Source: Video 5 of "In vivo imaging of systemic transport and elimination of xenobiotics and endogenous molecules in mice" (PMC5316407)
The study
The authors use two-photon microscopy in living, anaesthetised mice to follow fluorescent compounds through the intact liver, kidney and intestine, and measure fluorescence over time in different tissue compartments.

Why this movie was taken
It follows a fluorescently labelled bile salt, cholyl-lysyl-fluorescein (CLF), in the liver of a wild-type mouse. CLF (2.5 mg/kg) was injected into the tail vein. Red is TMRE, a mitochondrial membrane potential dye given beforehand to show tissue morphology, including hepatocytes; green is CLF. Blue is probably a Hoechst nuclear stain, which the paper lists among its dyes but does not mention for this video. Single merged view, raw data without image registration or de-shaking. The printed clock runs from 0.0 to 124.5 min; the clock time of the CLF injection is not stated, and even frame spacing is not confirmed. Scale bar 10 µm.

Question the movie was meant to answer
Where in the liver tissue is the CLF signal found after injection, and how does its location and brightness change over time?

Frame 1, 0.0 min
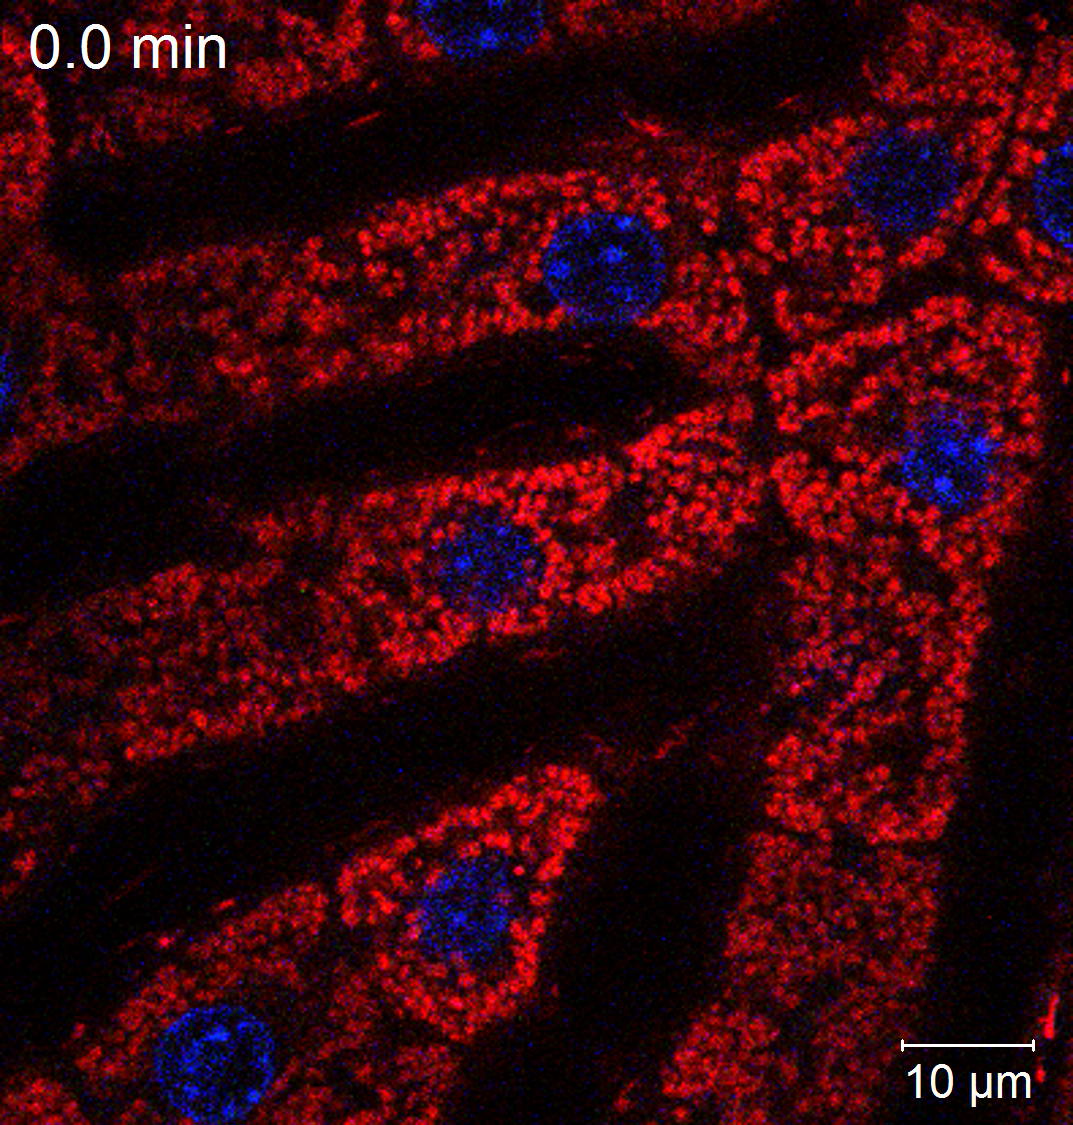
Hepatocytes in this living mouse liver stand in plates one to two cells thick, separated by sinusoids, the capillaries that carry blood past them. Each cell faces blood on its basolateral side and, where it meets a neighbour, helps form a bile canaliculus, a sealed channel roughly a micrometre wide. Bile salts normally cross the cell from blood to canaliculus. From other work, CLF is carried by Oatp-family uptake transporters and by the apical pump Mrp2, but not by Ntcp, the main bile-salt uptake carrier (PMC11579514), so this experiment tests uptake, transit through the cytoplasm and canalicular secretion in turn.

At the start, the tissue looks healthy and holds no CLF that I can distinguish from background: the sinusoids are dark and open, and neither cytoplasm nor cell borders carry its signal, so the dye has probably not yet reached this field. TMRE fills the hepatocytes with discrete, densely packed mitochondria, showing that they hold their membrane potential and so can probably supply the ATP that export pumps need. The round nuclei, probably Hoechst-stained, contain the bright chromocentres typical of mouse cells. Thin TMRE-positive streaks in the sinusoids could be mitochondria in the endothelial lining or in cells passing with the blood; a single image cannot separate these. Narrow mitochondria-free seams between adjoining hepatocytes mark cell borders, where canaliculi may lie, though no label confirms them yet.

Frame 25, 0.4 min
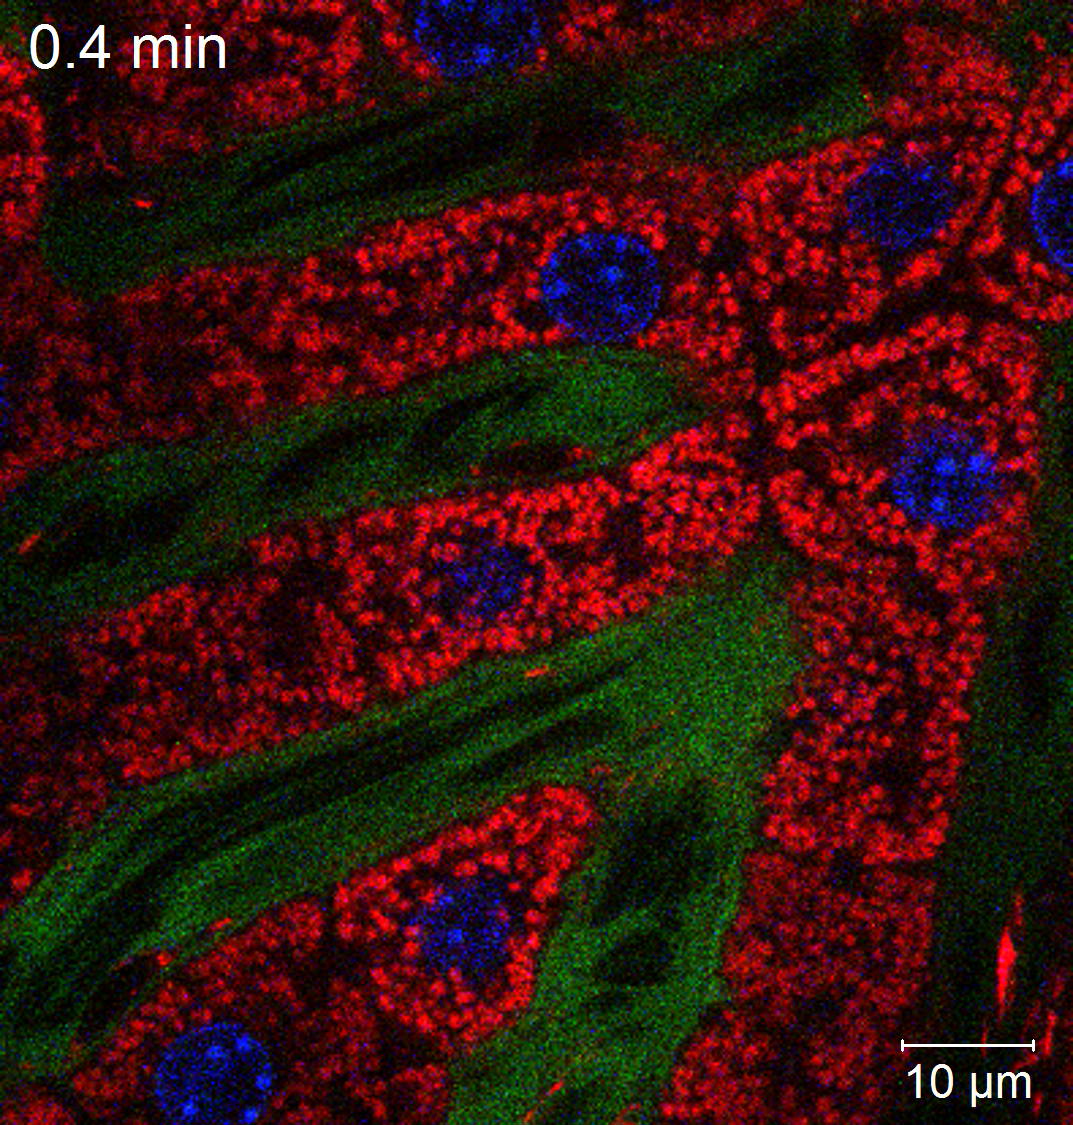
The CLF bolus has now reached the liver in the blood: plasma lights up between 0.3 and 0.4 min, after staying dark until then. Most dark, elongated shapes within the labelled plasma are probably red blood cells, which exclude CLF and are drawn out by flow during scanning, so the sinusoids are perfused. Signal is stronger in some sinusoids than others, perhaps because the bolus arrives unevenly or the plane cuts them at different depths.

CLF extends to the hepatocyte edges, and the fenestrated endothelium should let it enter the space of Disse, though that gap is not resolved here. The hepatocyte cytoplasm and the seams between cells still lack clear CLF signal, so delivery precedes detectable uptake and secretion. Mitochondria keep their TMRE signal.

Most TMRE-positive streaks in the sinusoids change position or vanish within a second or two, so these are probably passing platelets or leukocytes. A few short dashes stay fixed along the sinusoid walls and are probably endothelial mitochondria.

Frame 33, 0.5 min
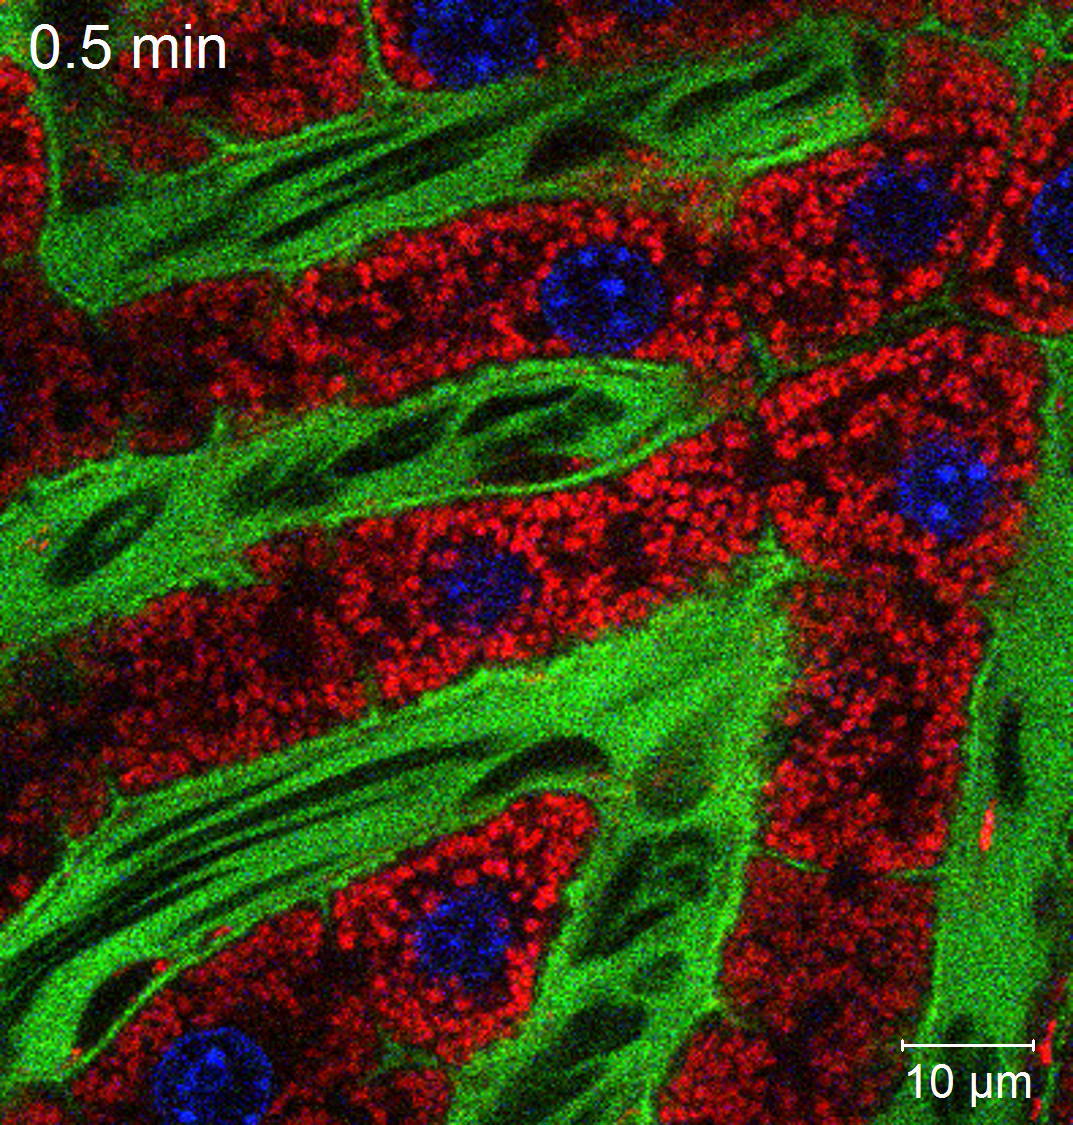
CLF now passes from the blood through the sinusoidal lining to the hepatocytes' basolateral surfaces. Plasma brightens steeply, and a thin rim, about a fifth brighter still, runs along many hepatocytes. This is probably dye in the space of Disse, where no red cells dilute it, and some may bind the microvillous membrane.

From there CLF enters the lateral clefts between hepatocytes. Between two adjoining cells it extends inward from the sinusoids on both sides, but both lines stop short of a dark central gap. That gap is probably the bile canaliculus, with tight junctions holding back the paracellular dye. These lines therefore show basolateral access, not secretion. CLF also lines the walls of a narrow slit above the rounded hepatocyte, so that space communicates with the blood side. The cytoplasm stays without clear CLF, so uptake is not yet detectable.

The sinusoid that was almost dark has caught up with the others within a few seconds, favouring staggered bolus arrival over plane depth. A few dark bodies stay fixed against the sinusoid walls, unlike red cells in flow, so these are probably endothelial or Kupffer cells.

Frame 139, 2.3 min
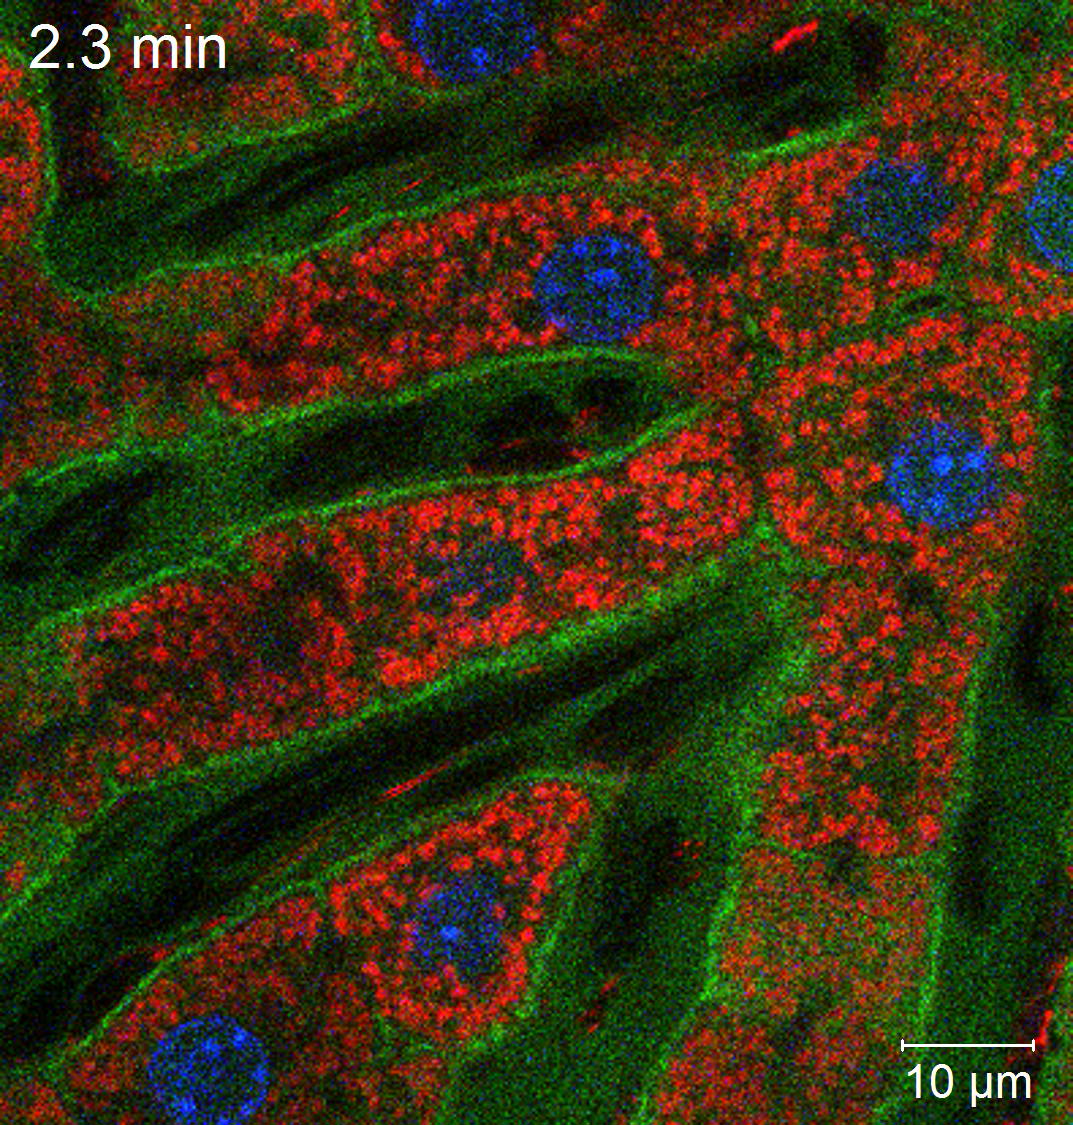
Hepatocytes are now taking CLF up across their basolateral membranes while it drains from the blood. Plasma signal falls from 0.5 min onward, to about half its peak by 1.9 min, probably through both mixing of the bolus and extraction. Labelled dextran in the authors' companion liver movie keeps more than half its peak plasma signal for about ten minutes, so rapid clearance probably matters more, although dextran is a larger molecule. Cytoplasm gains a diffuse signal between the mitochondria in every hepatocyte I can follow. The rise is clear by 0.8 min, when plasma is already fading, and on average it equals the signal in the sinusoids by about 2.1 min. Nuclei brighten alongside the cytoplasm, as expected if free dye passes nuclear pores. Oatp carriers probably drive this entry. Loading differs at least twofold between cells, reflecting either transporter differences or planes grazing some cells near their surface.

The basolateral rim loses under a third of its signal while plasma loses more than half. Some dye may therefore be held on microvilli or membrane, although filling cytoplasm just beneath adds to the rim. CLF outlines both walls of the slit above the rounded hepatocyte and leaves its core dark. Lateral clefts dim as their supply falls. The presumed canalicular gap remains dark, so secretion is not yet detectable. Mitochondria keep their TMRE, so uptake has not visibly disturbed their potential.

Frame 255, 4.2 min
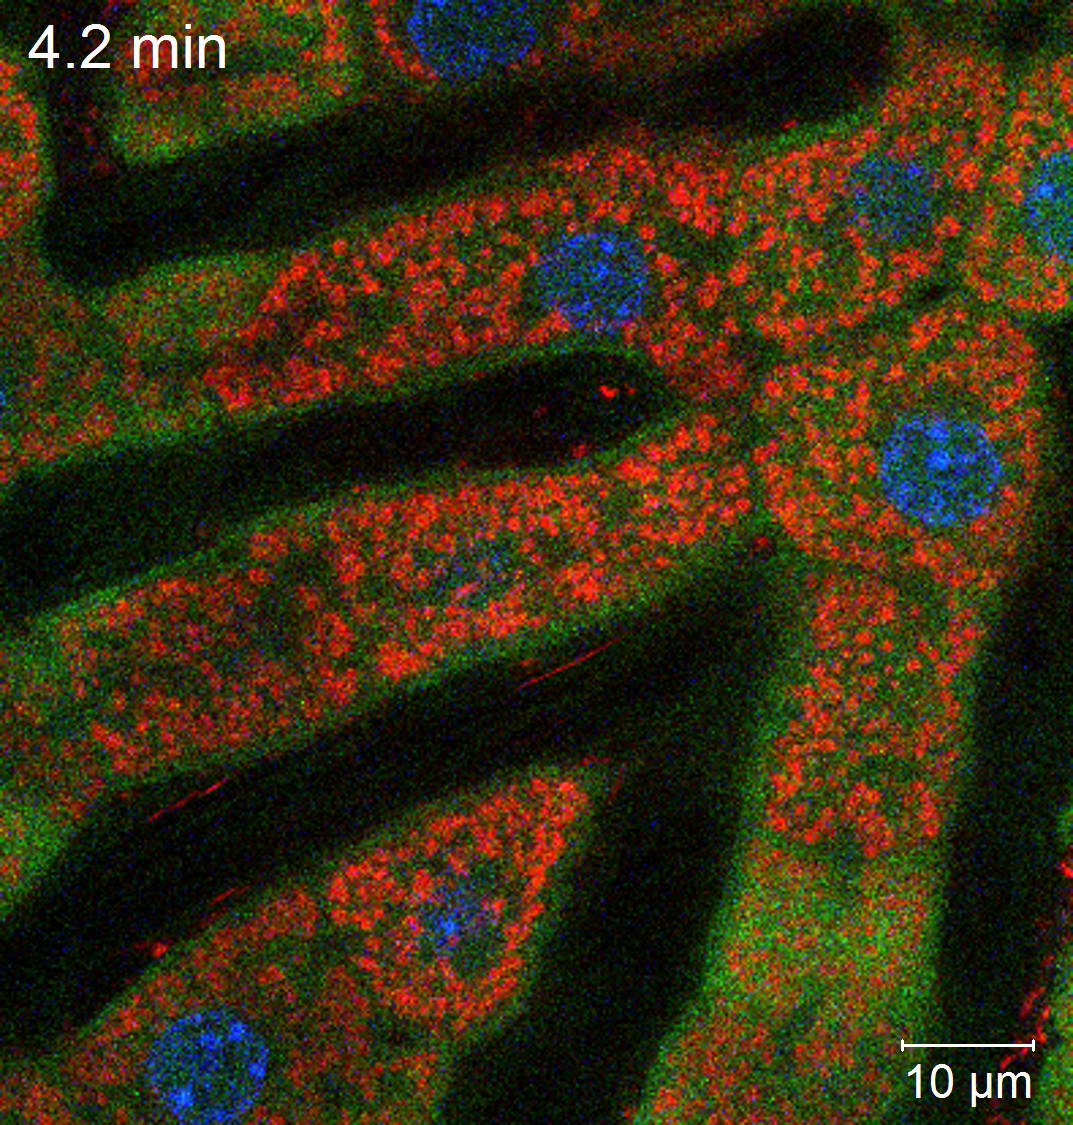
Hepatocytes now hold about four times the CLF signal of the blood beside them, so the gradient seen at delivery has clearly reversed. Plasma signal keeps falling, to about a quarter of its peak by 3.0 min and a sixth by 4.2 min. Red-cell silhouettes fade with it because the plasma contrasts less with them. TMRE-positive streaks still pass through the sinusoids, so the darkness reflects cleared dye rather than stopped flow.

The sharp basolateral rim blurs and sinks to the level of the cytoplasm over the same period, while signal spreads through the cell, clearest in mitochondria-poor zones beneath the sinusoidal surface. This suggests that rim dye was only loosely held, and probably both entered the cells and washed back into plasma. Brighter cytoplasm beside emptying blood implies net retention, probably through continued Oatp uptake and binding to cytosolic proteins. The cytoplasmic rise slows after about 3.8 min, as expected when the blood has little left to give. Loading remains uneven between cells, with one pale hepatocyte well ahead.

The presumed canalicular gaps stay dark, so uptake still outpaces any detectable secretion. Mitochondria remain TMRE-positive.

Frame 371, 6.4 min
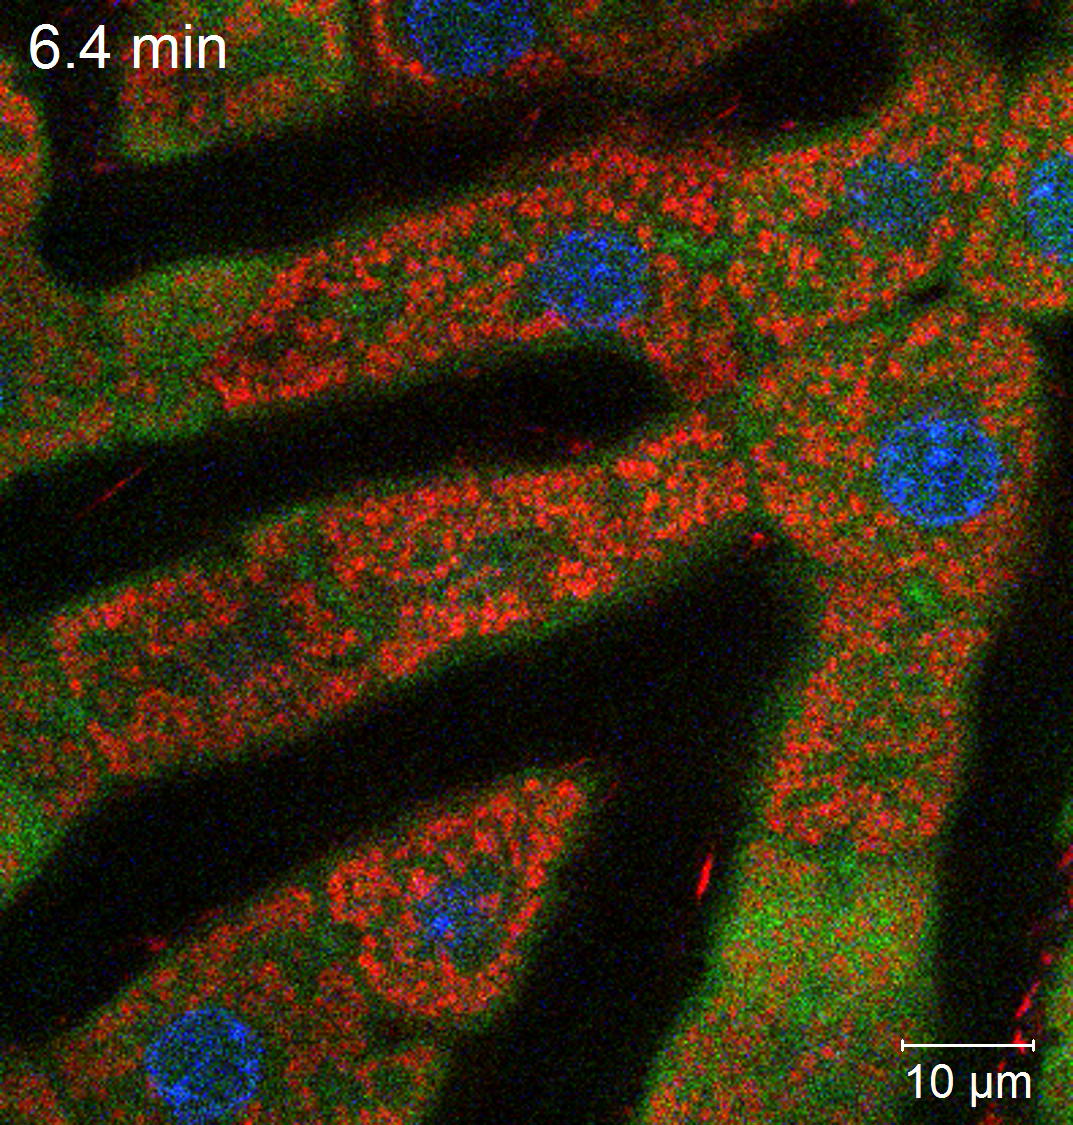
Hepatocytes now appear to be starting the next step, moving CLF from the cytoplasm toward the bile side. From about 5.5 min, small CLF-enriched patches emerge at contacts between cells. By 6.4 min faint, narrow segments mark several contacts: one beside a nucleus in the upper plate, one between the rounded hepatocyte and the cell below it, one along a seam in the middle plate, and dots at the ends of the pale hepatocyte. Plasma has meanwhile fallen to about a tenth of its peak, so this signal is not fresh dye entering from the blood. Probably canalicular pumps such as Mrp2 are beginning to concentrate CLF in narrow lumens. The segments are still faint, so vesicles gathering beneath the apical membrane could contribute.

Mean cytoplasmic signal has levelled off since about 4 min, consistent with exhausted supply and beginning export. The sub-sinusoidal band fades further while CLF persists deeper in the cells. The narrow slit above the rounded hepatocyte stays empty. Its walls carried CLF when dye was in the blood, so it faces the blood side and is probably not a canaliculus. Mitochondria remain TMRE-positive, and passing streaks show continued flow.

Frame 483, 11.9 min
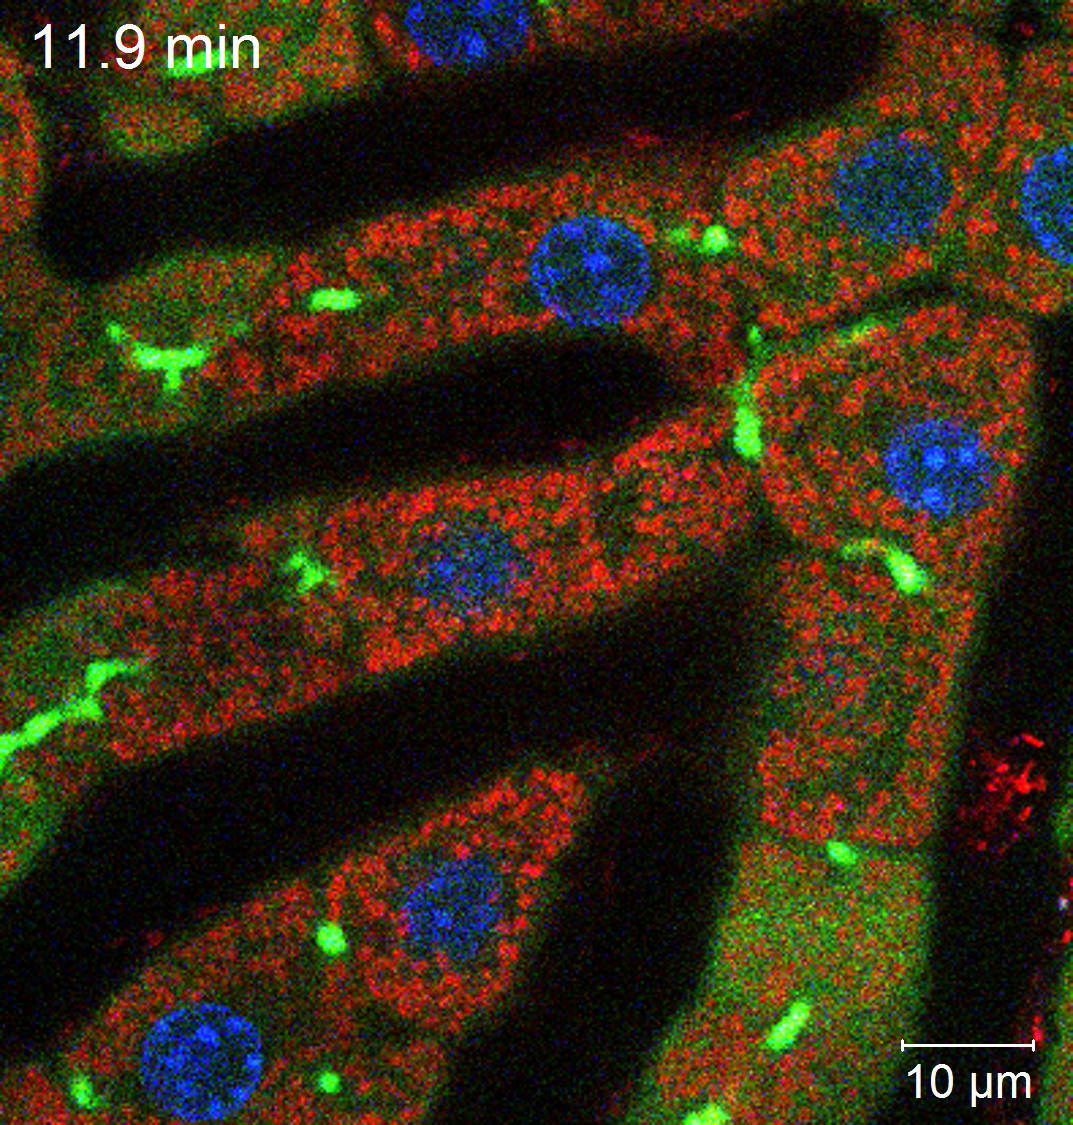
Hepatocytes are now secreting CLF across their apical membranes and concentrating it in bile canaliculi. The faint segments beside the nucleus and below the rounded hepatocyte sharpen by 7.2–8.2 min, and lumens across the field keep widening and brightening to 11.9 min. They form dots, tubes and branched segments, as expected when one plane cuts a connected network. Focus drift makes segments appear to lengthen or shorten, so these changes need not mean canalicular contraction.

The lumens now far outshine both cytoplasm and blood, implying uphill export, probably by Mrp2. Neighbouring sinusoids stay dark, so tight junctions show no visible leak back to blood. Most cytoplasm dims by roughly a tenth or more, but the pale hepatocyte does not dim at all, so emptying is uneven. The growth of the early segments into tubes favours lumens over vesicles. The dark slit beside a filled canaliculus stays empty, consistent with a blood-side space.

At about 9.3 min a cluster of TMRE-positive mitochondria appears in the sinusoid beside the plate and then moves along it by about 6 µm in two and a half minutes. It is probably a leukocyte crawling on the endothelium, as a resident Kupffer cell would be expected to stay in place.

